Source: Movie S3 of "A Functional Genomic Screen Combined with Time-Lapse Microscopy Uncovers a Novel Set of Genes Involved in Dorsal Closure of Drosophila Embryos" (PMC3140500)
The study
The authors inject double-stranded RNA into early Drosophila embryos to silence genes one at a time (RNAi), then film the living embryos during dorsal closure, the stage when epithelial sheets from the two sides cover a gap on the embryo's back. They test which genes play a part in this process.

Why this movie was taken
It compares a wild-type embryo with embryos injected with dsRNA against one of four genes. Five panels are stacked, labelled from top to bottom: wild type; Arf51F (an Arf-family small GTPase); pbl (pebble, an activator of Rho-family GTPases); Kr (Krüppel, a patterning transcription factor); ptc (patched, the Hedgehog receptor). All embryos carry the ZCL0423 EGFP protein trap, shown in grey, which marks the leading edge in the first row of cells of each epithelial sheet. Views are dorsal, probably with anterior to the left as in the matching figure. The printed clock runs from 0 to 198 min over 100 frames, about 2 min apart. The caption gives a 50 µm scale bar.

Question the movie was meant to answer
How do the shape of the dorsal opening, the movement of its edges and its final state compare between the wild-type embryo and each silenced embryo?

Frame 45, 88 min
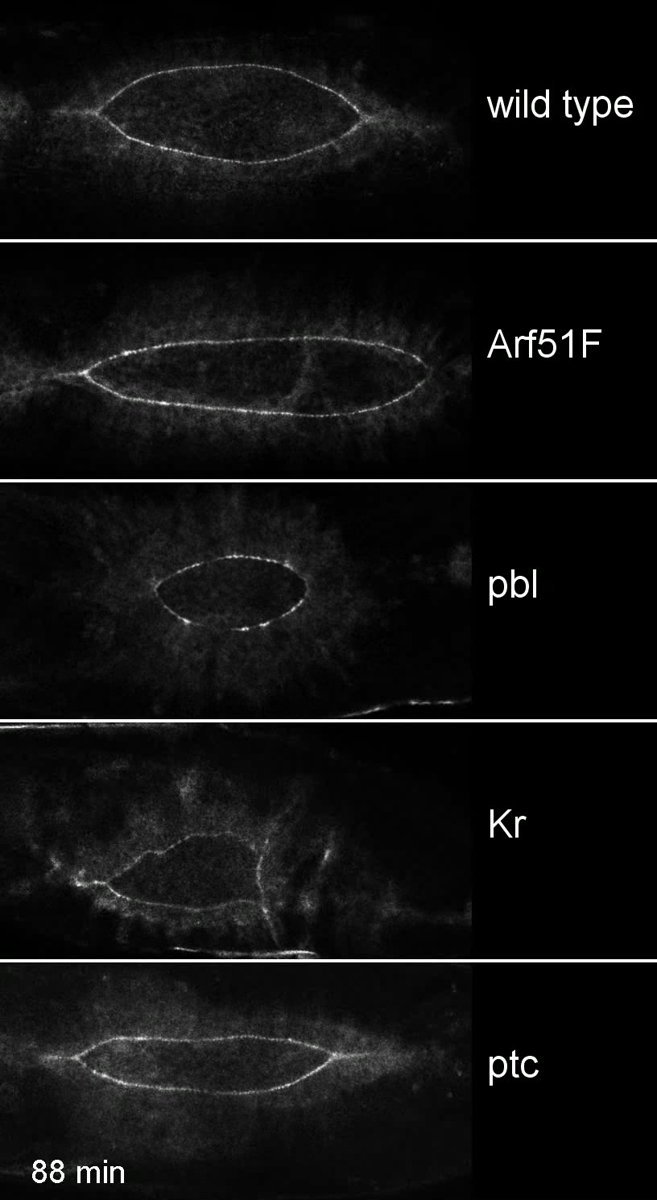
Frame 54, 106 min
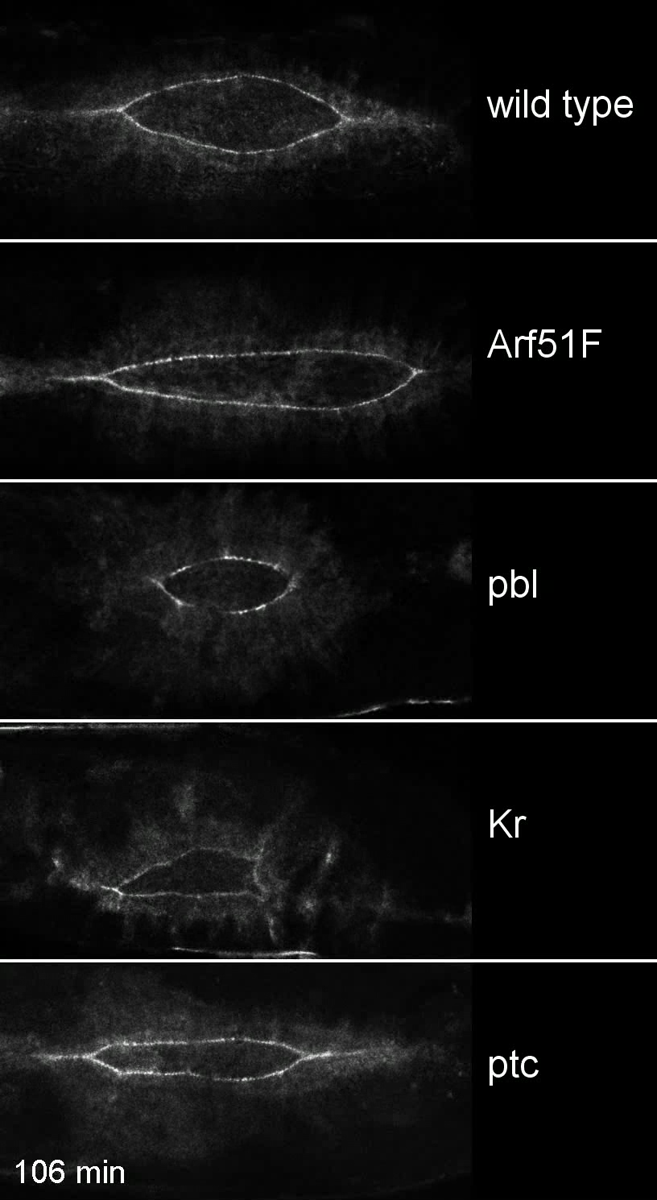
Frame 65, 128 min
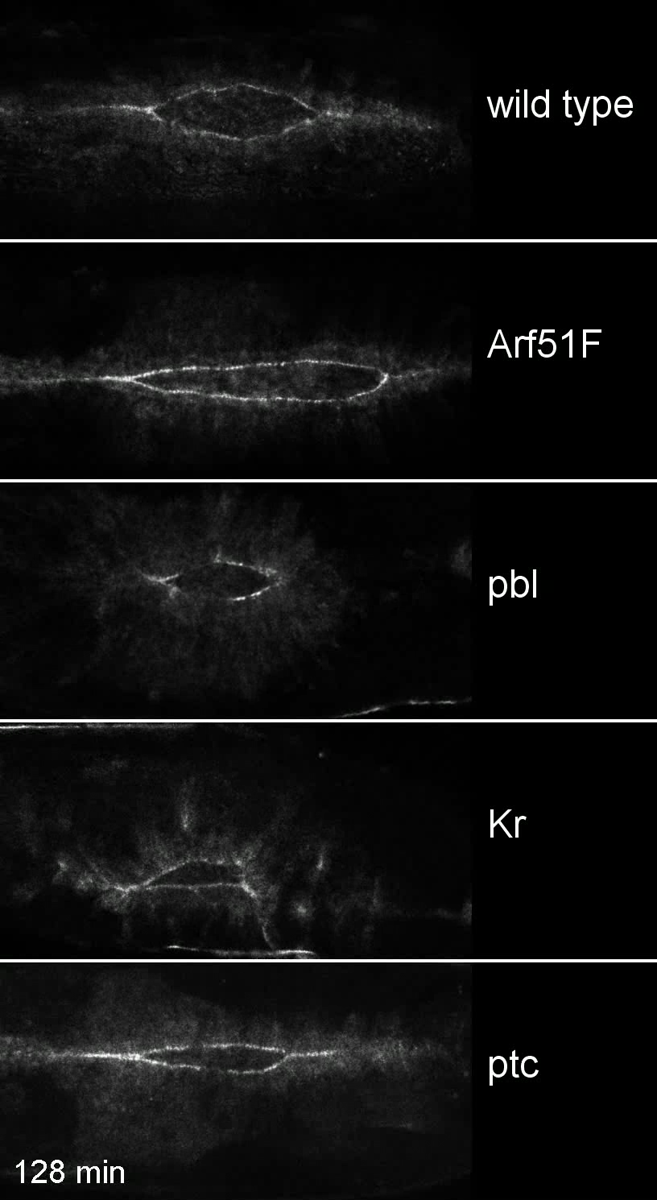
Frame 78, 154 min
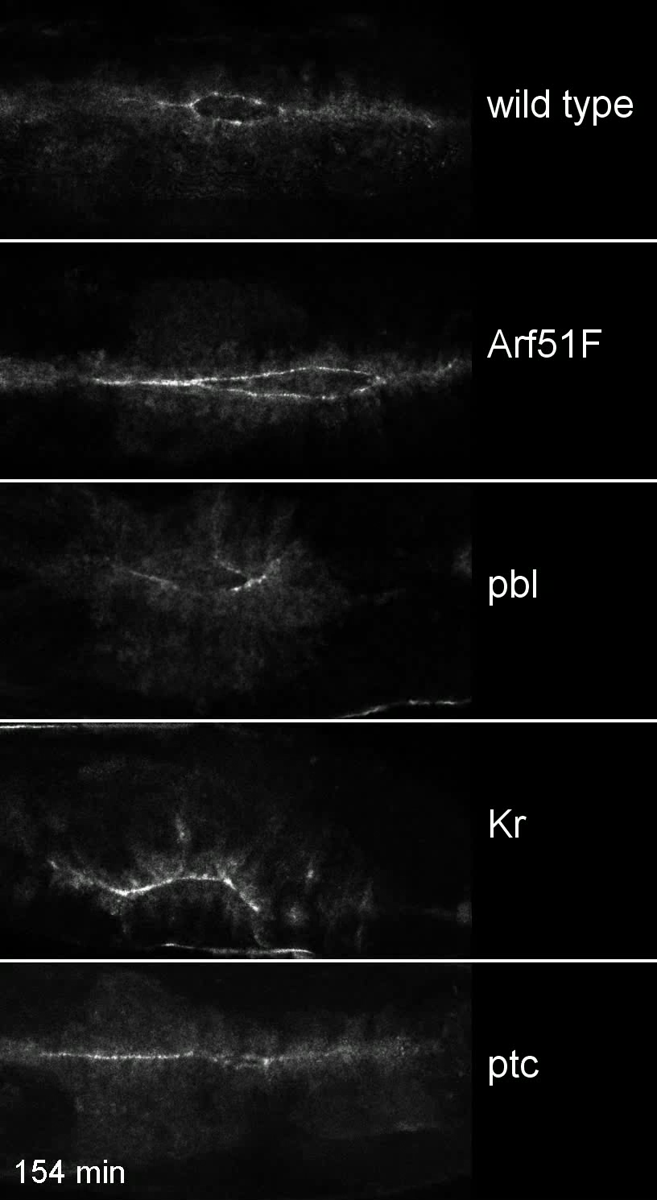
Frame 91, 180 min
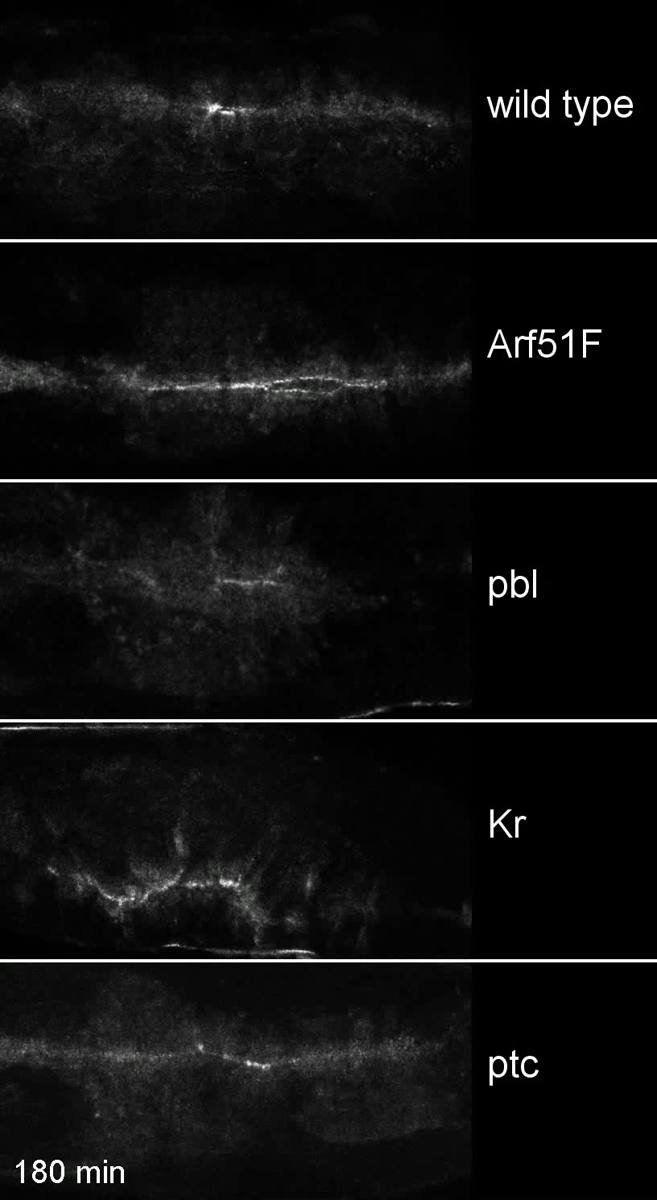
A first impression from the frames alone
The Arf51F posterior canthus sharpens, then blunts and crawls while a corner forms on one flank. The frames show a pointed posterior end at about frames 51–57. It then becomes a blunt end with a bright tip, and one flank runs straight from this tip to a distinct corner. The corner persists for many frames while the posterior canthus hardly advances and the anterior one speeds up. A uniformly tensed edge should be smoothly curved, so a lasting corner suggests a local change in tension, adhesion or attachment. Inference: posterior zipping engages and then stalls or slips, perhaps because protrusions or junction delivery are weak there. It is also possible that the two ends depend differently on Arf51F.

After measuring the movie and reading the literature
Arf51F embryo closes mostly from its front end
Late in closing the gap on its back, the one Arf51F-silenced fly embryo filmed seals 2.6 to 2.9 times farther from the front than from the rear, but lasting edge corners occur in all three control embryos and front-biased sealing in one, so this may be a stronger form of a known imbalance.

Dorsal closure ends with two epidermal sheets zipping together from the front and rear corners (canthi) of an eye-shaped hole. The first reader saw the rear canthus of the Arf51F-silenced embryo sharpen, blunt and crawl while a corner formed on one flank, and suggested that posterior zipping stalls.

The decisive test, separate canthus speeds in several Arf51F embryos, cannot be run: there is one embryo and no junction or protrusion marker. Its cause is therefore untested.

The unequal motion is real in that embryo. The ends move equally in frames 52-60; from 60 to 88 the anterior canthus travels 132-152 px and the posterior 50-52 px. The posterior end slows to 0.40 px/frame at its slowest, against a median of 1.83, and then recovers. Rearward tissue drift supplies part of this, so it is a slowdown, not an arrest.

The corner is real too, but not special. It holds position in 20 of 32 frames, beyond chance. Persistent corners also occur in 3 of 3 closing control embryos, with equal or larger angles; one of the four S3 and S4 wild-type flanks only just exceeds chance. The Arf51F corner is also present before the slowdown. The first reader's premise that a normal edge is smoothly curved is therefore wrong. 'Blunting' is slight: the larger change is the anterior taper to about 15 degrees.

I tested whether hole shape explains the speeds. The gap is steeper at the posterior end, which favours a faster anterior canthus, and in frames 56-68 slope and convergence predict the tracked speeds well. In frames 68-76 they do not: they predict 15-19 px/frame anterior against 7.0 tracked, and 2.1-2.4 posterior against 0.7. Convergence near the posterior end also falls at frames 72-80. Shape contributes, but I cannot say how much, and the slowdown remains unexplained.

Front bias exists in 1 of 3 controls (S4, ratio 1.6-2.3); the other two are near equal, so the Arf51F ratio exceeds every control measured here. The nearest paper, PMC7642946, reports a 45% faster anterior canthus in wild type and four deficiencies with exacerbated asymmetric zipping, linked to local amnioserosa ingression. That makes a stronger form of a known imbalance the most economical reading. What is left as new is a single Arf51F example.

The source paper reports inefficient zippering at both ends and plots only total width; its Figure 3 shows the asymmetric hole without comment. Loss of the Arf-GEF Steppke delays sealing at both canthi, making a zipping role plausible but not an end-specific one. Measuring both canthi in the authors' other Arf51F movies would settle it.

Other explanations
1. Posterior zipping weakens temporarily because of Arf51F loss (about 17%). For: slowdown exceeds the shape prediction, local convergence falls at frames 72-80, bright tip. Against: normal-looking posterior speed before and recovery after; no visible reopening of the seam; the paper reports inefficiency at BOTH ends; n=1, no marker.
2. Irregular amnioserosa ingression drives fast anterior zipping (about 15%). For: the stated cause in PMC7642946, all four deficiencies of that class. Against: untested; cells not resolved here.
3. Drift or tilt alone (about 5%). For: 10 px of rearward drift. Against: the travel difference is 82-100 px; correcting by 10 px leaves a ratio of about 2.0 at the 6-px threshold (inference).
4. An Arf51F-specific corner from local tension (about 3%). Against: corners in 3 of 3 controls, with equal or larger angles. For: in this embryo it lies farther posterior than in the S3 and S4 wild types.

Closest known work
PMC7642946 (opened), nearest: in wild type the anterior canthus zips 45% faster (citing Peralta 2007, not opened); four 2L deficiencies show exacerbated asymmetric zipping, two anterior-led and two posterior-led; some embryos keep a blunt posterior canthus. Same kind of event. What is left as new is only one Arf51F RNAi embryo with a front bias and a temporary posterior slowdown.

PMC3140500 (source, opened): same embryo, inefficiency at both ends.

PMC7665897 (opened): loss of the Arf-GEF Steppke delays sealing at both canthi, then normal timing; related pathway, different timing.

PMC9102720 (opened): formin mutants, slow zipping, missing or malformed single canthi.

PMC6469929 (opened): fusing-front geometry varies along the axis and within segments; the passages read do not describe this corner.

PMC6027880 (opened): lists Arf51F in Df(2R)44, citing the source paper; no end-specific effect in the passage found.

PMC5339884 (opened) and PMC9553006 (opened): zippering or total length; no end-specific Arf51F result in passages read.

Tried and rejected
First ptc trace followed the clock label; redone with it masked. A 4-px threshold ran into the fused seam. My earlier statement that gap shape explains most of the speed ratio was tested against tracked speeds and withdrawn as a quantity. My earlier 'pause' at 0.1 px/frame depended on the 6-px threshold; now called a slowdown. S1 traces failed at frames 64 and 68, and S1 was absent from the corner count in a check, so only a check supports it. S2 RNAi panels give no matched closing comparison.

